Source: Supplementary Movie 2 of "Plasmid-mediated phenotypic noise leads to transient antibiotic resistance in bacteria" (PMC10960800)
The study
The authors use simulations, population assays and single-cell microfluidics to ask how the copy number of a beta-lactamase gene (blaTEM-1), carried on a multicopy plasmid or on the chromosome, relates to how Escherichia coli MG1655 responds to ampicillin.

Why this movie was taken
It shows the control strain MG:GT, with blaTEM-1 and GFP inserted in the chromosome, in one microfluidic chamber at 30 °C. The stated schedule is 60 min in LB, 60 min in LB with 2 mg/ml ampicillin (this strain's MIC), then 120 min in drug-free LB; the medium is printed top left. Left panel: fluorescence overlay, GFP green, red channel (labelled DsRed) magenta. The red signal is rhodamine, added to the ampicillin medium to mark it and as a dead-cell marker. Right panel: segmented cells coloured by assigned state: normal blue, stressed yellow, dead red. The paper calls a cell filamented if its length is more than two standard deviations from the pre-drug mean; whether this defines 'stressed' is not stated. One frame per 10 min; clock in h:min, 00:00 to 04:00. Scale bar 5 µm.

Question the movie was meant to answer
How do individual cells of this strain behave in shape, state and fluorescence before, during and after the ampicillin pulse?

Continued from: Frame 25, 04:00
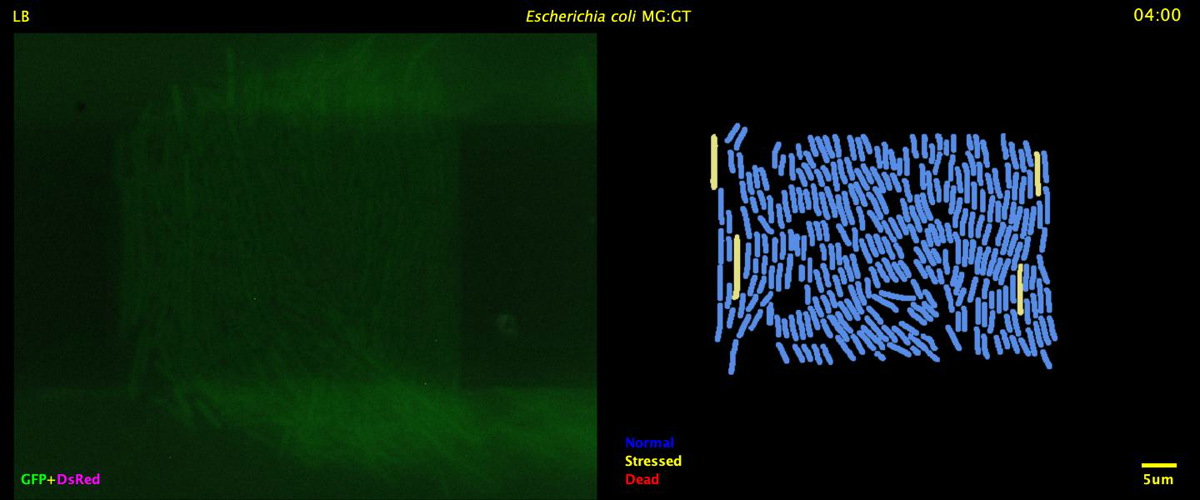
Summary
These *E. coli* survive a short ampicillin pulse by continuing to elongate while division is blocked, then dividing into short rods again. Ampicillin inactivates penicillin-binding proteins, while periplasmic TEM-1 hydrolyses incoming drug. Until 01:00, crowded rods with a median near 3.4 µm grow in LB with only sporadic stressed calls. Rhodamine arrives at 01:00, is strong by 01:10 and has gone by 01:50, so the full dose lasts 30–50 minutes. Stressed cells reach a quarter to a third by 01:30, about 70% by 01:40 and over 80% by 01:50. The stressed label behaves as a length cutoff near 6.4 µm, so these shares report elongation, not a separate stress signal. Elongation without septation fits PBP3 inhibition, perhaps with an SOS contribution; neither was measured. Stressed calls peak near 95% at 02:10 in drug-free LB, with many cells 8–11 µm long. Division restarts clearly around 02:40–02:50, and normal cells reach nearly 90% by 03:10. Median length is still about 4.3 µm at 03:20 and approaches its pre-drug value, about 3.6 µm, only by 04:00, when four stressed calls remain. Growth pushes cells out of the chamber throughout.

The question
Partly answered. Before drug, cells are short and almost all normal (00:00). During the pulse, most filament after a lag (01:10 to 01:40). Filamentation peaks after washout (01:50 to 02:10) and reverses with fairly similar timing across the chamber (02:50 to 03:20, still normal at 04:00). Shape and state are therefore clear for the population, but individual fates are not: 10-minute frames, expulsion and segmentation errors prevent reliable tracking. No cell is ever classed as dead, yet dye is absent after washout, a few dye-bright bodies at the margins stay unclassed, and expelled cells are not followed. GFP stays near background; it drifts up by about a fifth over the movie without an abrupt jump at the pulse, which is not clear induction. In the plasmid strain's movie, bright and dim cells coexist, many dim cells at the edges take up dye and are classed as dead, and recovery is less complete at the end. That fits more uniform behaviour here, but its dose was 8 mg/ml and its dye stayed longer, so copy number cannot be isolated as the cause.

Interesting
First, filamentation outlasts the drug, and division returns in a burst about 50–80 minutes after washout. Replacement of acylated PBP3, or loss of SulA, could set this delay. In other work, *E. coli* carrying a chromosomal CTX-M-1 beta-lactamase also filaments first under cefotaxime and returns to normal-sized growth, which its authors attribute to the drug being degraded (PMC4367913). Here the flow removed the drug, so hydrolysis need not set the timing. The lag is clear; its cause is a guess. Imaging FtsZ, labelled PBP3 and an SOS reporter, including in a *sulA* mutant, would separate them.

Second, no dead-classed cells appear at the stated MIC. The plasmid strain's movie shows that the same readout can mark dead cells within about 20 minutes of dye arriving, so their absence from 01:10 to 01:40 is informative. The pulse may be too short to kill, or packed cells may jointly hydrolyse the drug. Dye exclusion does not show ampicillin levels. I am moderately sure lysis was rare inside the chamber. Varying cell density and pulse length, with dye kept in afterwards, would test this.

Third, stressed cells sometimes lie in aligned groups, and neighbouring filaments divide together (03:00 to 03:10). Shared ancestry, cell-cycle stage or local drug exposure could explain it. My confidence is low: during the pulse, neighbours shared the stressed label no more often than chance could explain, although touching cells were hard to count separately, and crowding alone aligns cells. Lineage tracking at one-minute intervals, comparing sisters with unrelated neighbours, would test it.

